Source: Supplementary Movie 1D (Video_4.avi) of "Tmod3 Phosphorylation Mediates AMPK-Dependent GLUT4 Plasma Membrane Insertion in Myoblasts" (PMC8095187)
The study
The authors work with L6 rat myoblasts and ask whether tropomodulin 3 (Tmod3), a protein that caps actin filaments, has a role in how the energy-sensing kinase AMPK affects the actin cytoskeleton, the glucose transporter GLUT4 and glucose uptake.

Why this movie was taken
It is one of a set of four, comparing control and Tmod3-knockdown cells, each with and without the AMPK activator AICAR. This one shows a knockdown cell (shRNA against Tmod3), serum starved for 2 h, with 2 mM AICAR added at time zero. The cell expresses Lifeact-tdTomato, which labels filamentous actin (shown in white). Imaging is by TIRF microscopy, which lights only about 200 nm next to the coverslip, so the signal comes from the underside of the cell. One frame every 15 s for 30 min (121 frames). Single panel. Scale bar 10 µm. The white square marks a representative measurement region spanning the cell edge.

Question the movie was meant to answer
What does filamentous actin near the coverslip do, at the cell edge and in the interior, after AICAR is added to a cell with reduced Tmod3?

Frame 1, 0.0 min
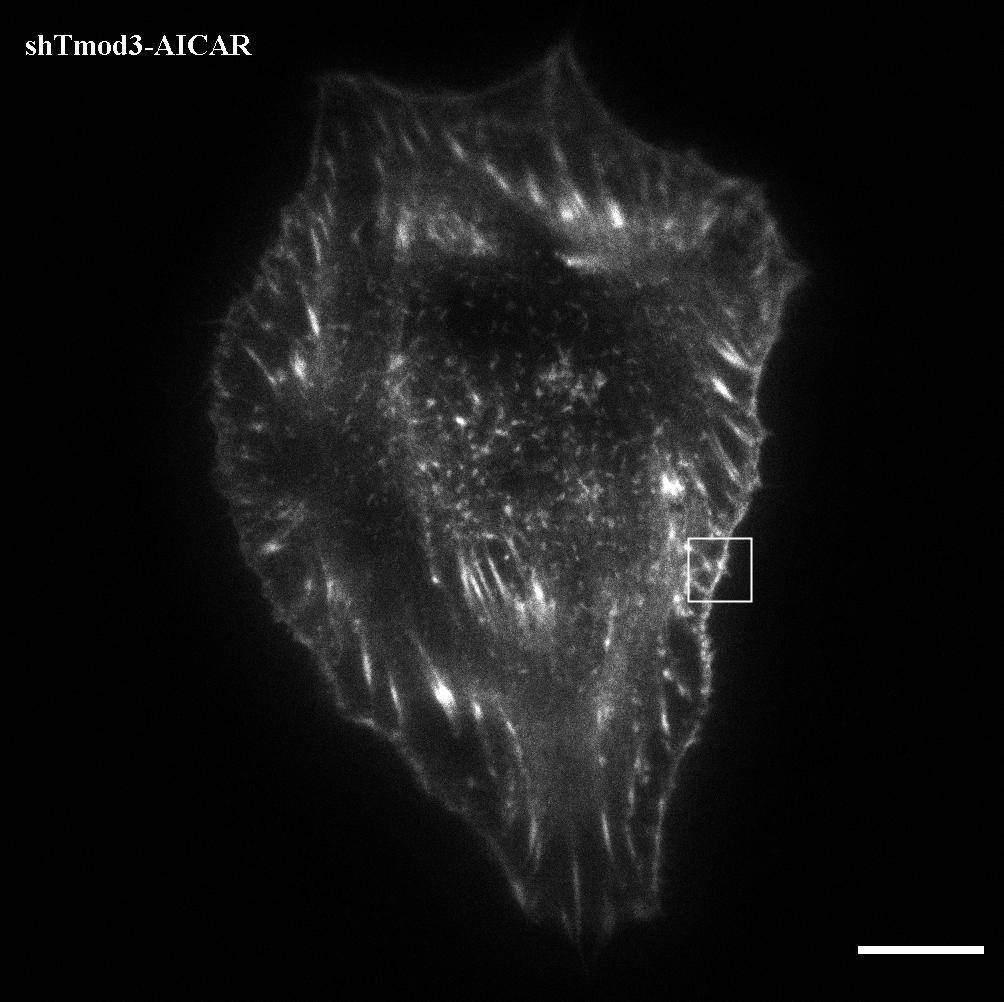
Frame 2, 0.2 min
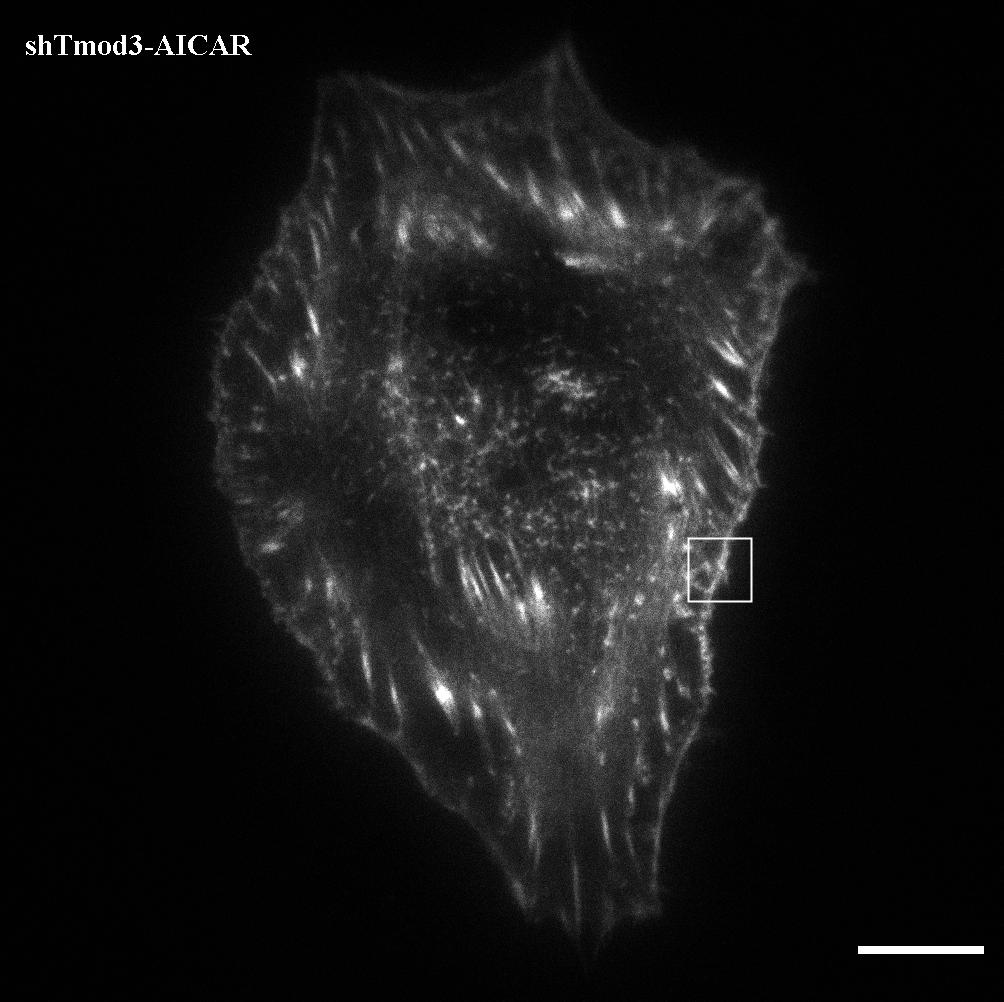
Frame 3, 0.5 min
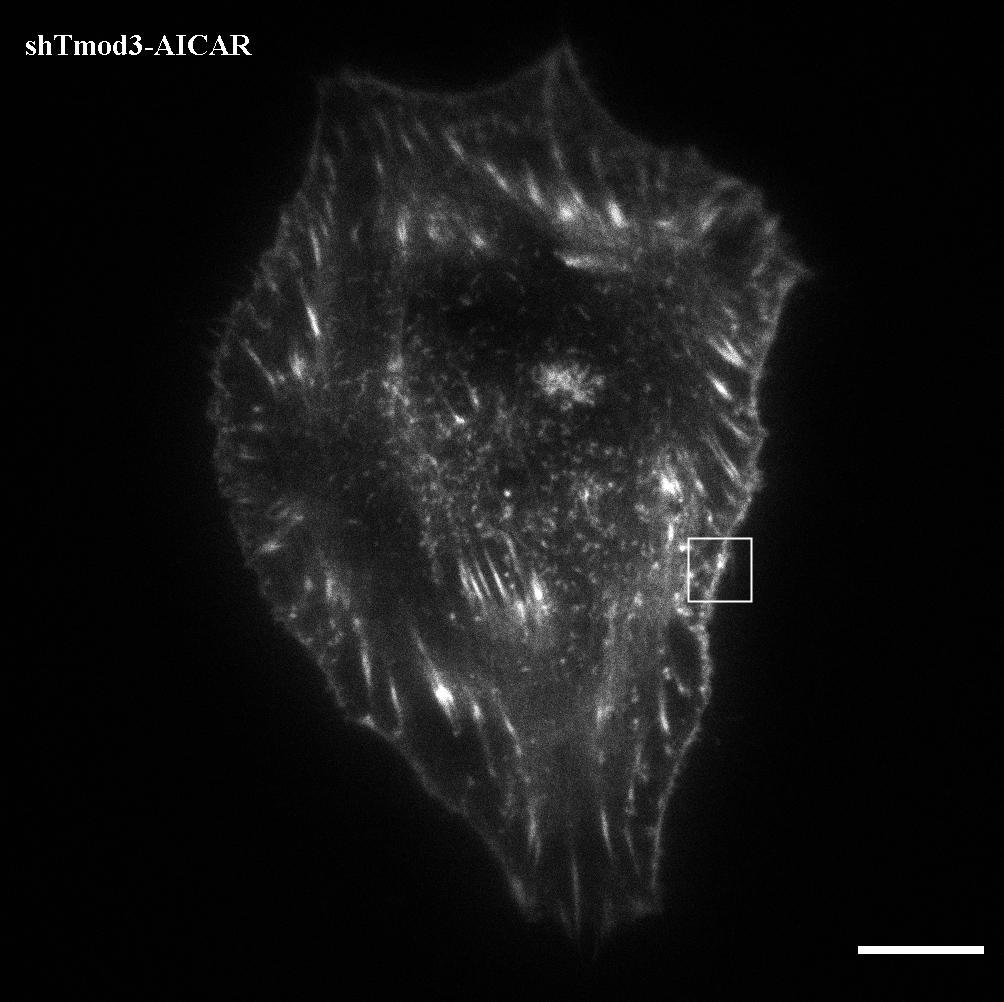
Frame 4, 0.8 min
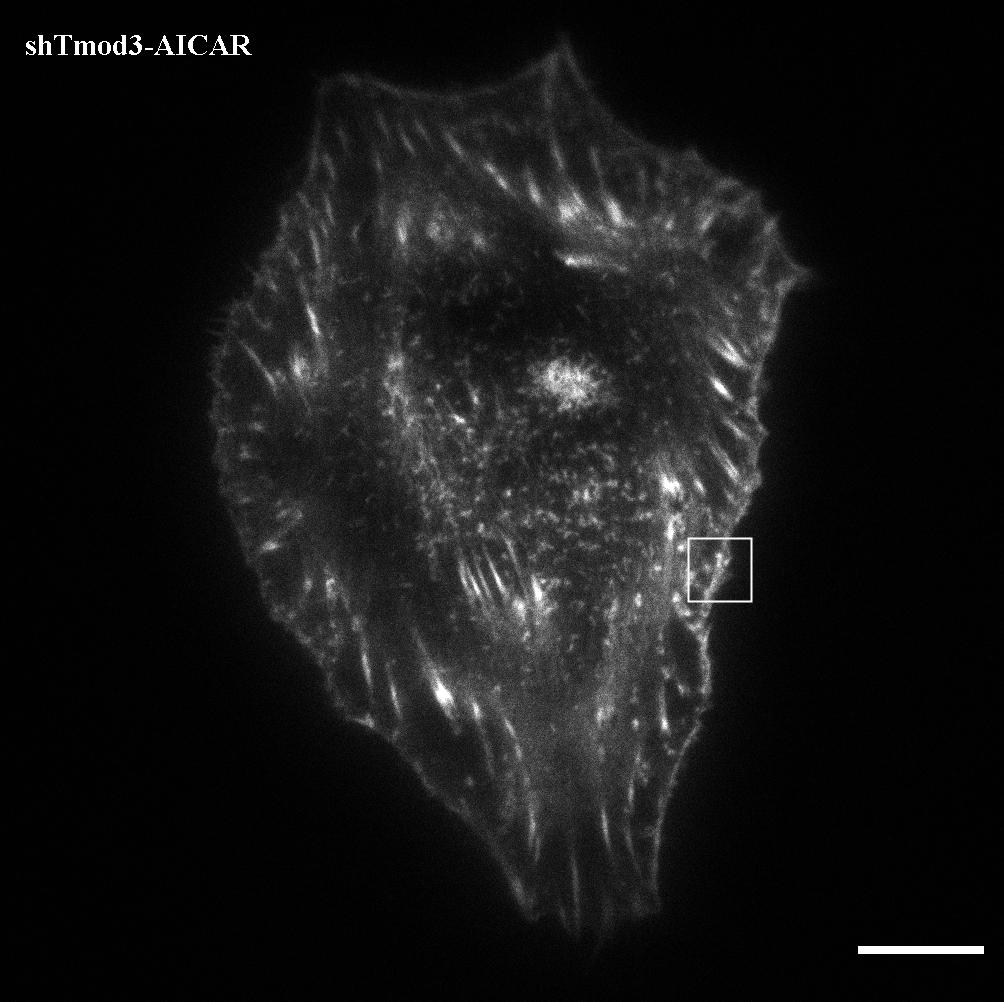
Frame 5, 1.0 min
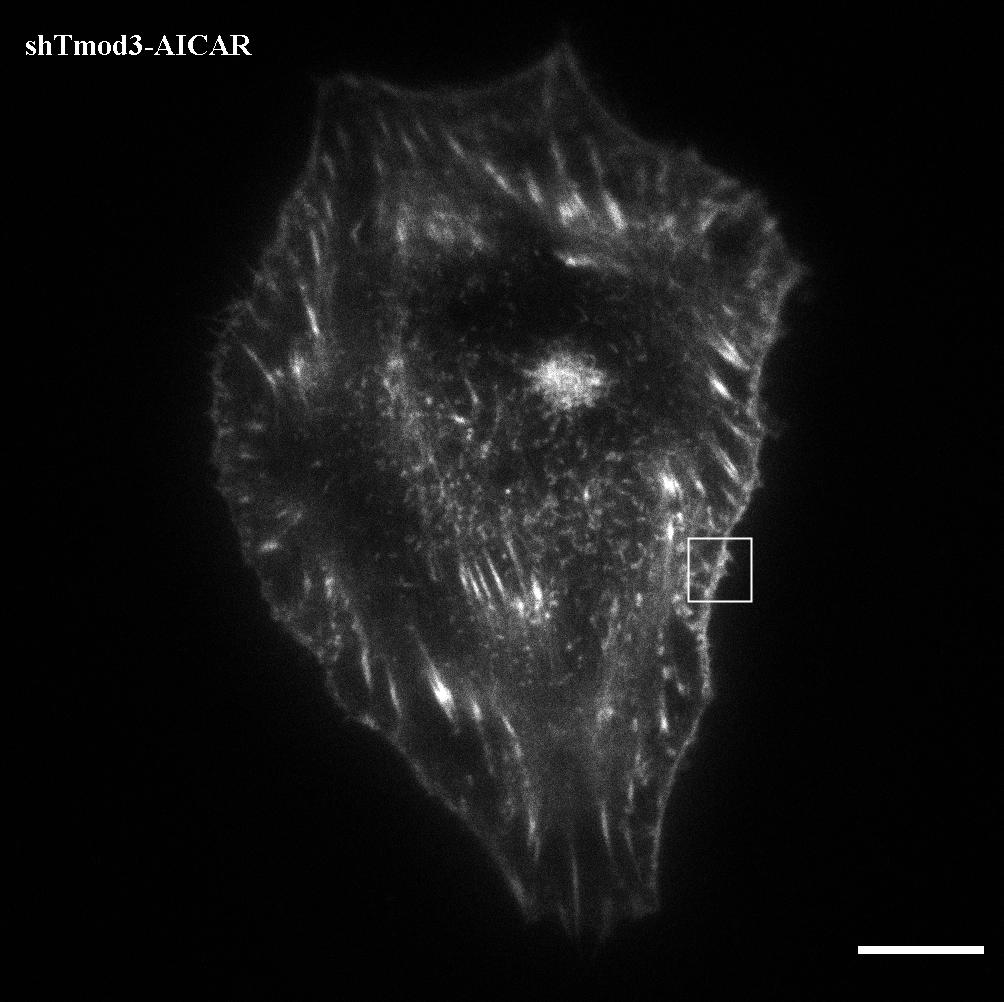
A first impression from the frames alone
A single actin patch grows from a fixed centre, hollows into a ring and breaks up unevenly. Seen: a loose cluster present at time zero fills into a disc by 1.5 min, loses actin from its centre by 2.5 min, becomes a lobed ring by 3.2 min and is open by 4.2 min. The arc away from the narrow end fades first. Inference: assembly leads and disassembly follows, as in an excitable ventral actin wave. Uneven survival of the arcs suggests that local cortex state or membrane distance decides where the front lives. The patch began too early to need AICAR, and scarce Tmod3 does not prevent it. A wave inside the imaging window could distort short actin measurements made in the cell interior.

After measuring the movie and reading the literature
Spreading actin ring under a muscle precursor cell
Under this muscle precursor cell an actin patch spreads outward, hollows into a ring and breaks up, much like the actin waves known on the underside of other cells; a similar ring forms in one undrugged cell in the same paper.

Mechanism could not be tested: there is no second marker, inhibitor, pre-drug recording or proof of knockdown in this cell. What can be judged is the form and timing of actin.

The observation holds for one event in this cell. A loose actin cluster, present in frame 1, fills into a disc, empties from the centre, becomes a lobed ring and breaks into arcs. Gain and loss of actin both move outward: peak time goes from 1.0 min at the centre to 3.75 min at 4-5 µm, and half-loss from 1.75 to about 4.5 min. The front moves at 1.2-1.6 µm/min and actin peaks at about four times baseline. The lower-right arc lasts to about 8 min. The top and right fade first, but the upper-left lobe lasts longer.

Rings or arcs appear in 3 of 6 movies seen: this one, the scrambled AICAR cell and an untreated rescue cell. Scr-Control, shTmod3-Control and WT-AICAR gave no clear ring. So AICAR is not strictly required, on one untreated cell, but 2 of 3 against 1 of 3 cannot show whether it changes frequency. One of two knockdown movies had a ring.

The best explanation is a ventral F-actin wave. Published waves in U2OS cells arise spontaneously and move at 1.61 ± 1.06 µm/min. Excitability and Arp2/3 dependence are inferred from that likeness.

Three measurements limit the case. The centre falls only a little below its starting level and never below its surroundings; nearby stress fibres dim by up to about a quarter and recover, partly flicker; and in the scrambled AICAR cell loss spreads faster than gain. The first two do not produce a fourfold expanding ring, but membrane approach may contribute. Why arcs die unevenly is untested.

The measurement warning is only partly right. A 5 µm square on the patch reads 3.1 times its start at 1.5 min, yet over a roughly 1,550 µm² interior the excess was at most about 5% at sampled times. The square drawn in this movie lies at the edge, away from the wave; the paper's interior regions were drawn by hand and their sizes are not given in the passages read.

The paper describes no ring. Its figure samples every 5 min and shows a spot; its averaged knockdown trace is flat. The nearest paper opened is PMC3206032. What remains new is the cell type and one knockdown-line cell: a clean but ordinary new case.

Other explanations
(1) Membrane moving towards the coverslip as sole cause, ~5%. For: TIRF signal, no membrane marker, border of a dark oval; adhesion follows published waves. Against: about 4x local gain with filamentous texture, centre emptying while the ring brightens, and published waves also visible in epifluorescence with F-actin half-maximal 48 ± 30 s before close contact. A contribution is not excluded.
(2) Podosome-like rosette that is not a wave, ~5%. For: punctate ring; PAK-inhibited MEF rings look podosome-like. Against: those rings themselves behave as waves, and this one expands and is gone within about 8 min. No adhesion marker.
(3) Circular dorsal ruffle or macropinocytic cup, ~3%. For: disc-to-ring form. Against: TIRF sees only the basal ~200 nm. No dorsal view.
(4) Caused by AICAR or by Tmod3 loss, ~2% as a necessary cause. Against: a ring in 1 of 3 untreated movies and in scrambled and rescued cells. Changed frequency remains untested.
(5) Flicker, focus, drift or compression, <1%.
The first reader's idea that local cortex state or membrane distance decides which arcs survive is untested: n = 1 main event.

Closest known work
Nearest: PMC3206032 (opened). TIRF of ventral F-actin waves in U2OS, B16-F10 and MEFs; 60% of U2OS cells spontaneous, 1.61 ± 1.06 µm/min. Same: expanding ventral F-actin, speed, lifetime, no stimulus needed. Left as new: L6 myoblasts, and one knockdown-line cell.
PMC12273633 (opened): PAK-inhibited MEFs make ventral actin rings and waves that drive protrusion on reaching the edge; trigger differs. PMC4354152 (opened): same group, insulin and Tmod3 in adipocytes; mentions a 'temporal burst of cortical actin wave' but no disc or ring in the passages read. PMC4370635 (abstract only): EGF/ARF6 ventral rosettes expanding as waves. PMC12380181 (abstract only): review of ventral signalling and actin waves.

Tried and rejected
Burst detector: it finds the known main event (59.7, 66.2 µm² at two thresholds), Scr-AICAR (31.4, 35.5) and WT-Control (33.8), but at the lower threshold also a 27.8 µm² hit in shTmod3-Control near a neighbouring cell, a 36.7 µm² late hit in WT-Control, and hits up to 22.9 µm² in WT-AICAR; none over 10 µm² in Scr-Control. Size alone therefore does not identify a ring: the ring calls are by eye. Lobe counts and areas in a check and centroids in a check included nearby mesh and are not used. Square and white-ROI rows in a check were averaged over one axis only; the patch square was redone in a check, the white ROI was not. My earlier statement that nearby stress fibres stay steady was wrong and is withdrawn. WT-Control radial profile is too irregular for a speed. Searches for myoblast waves, AICAR/AMPK waves and tropomodulin waves found no direct match.

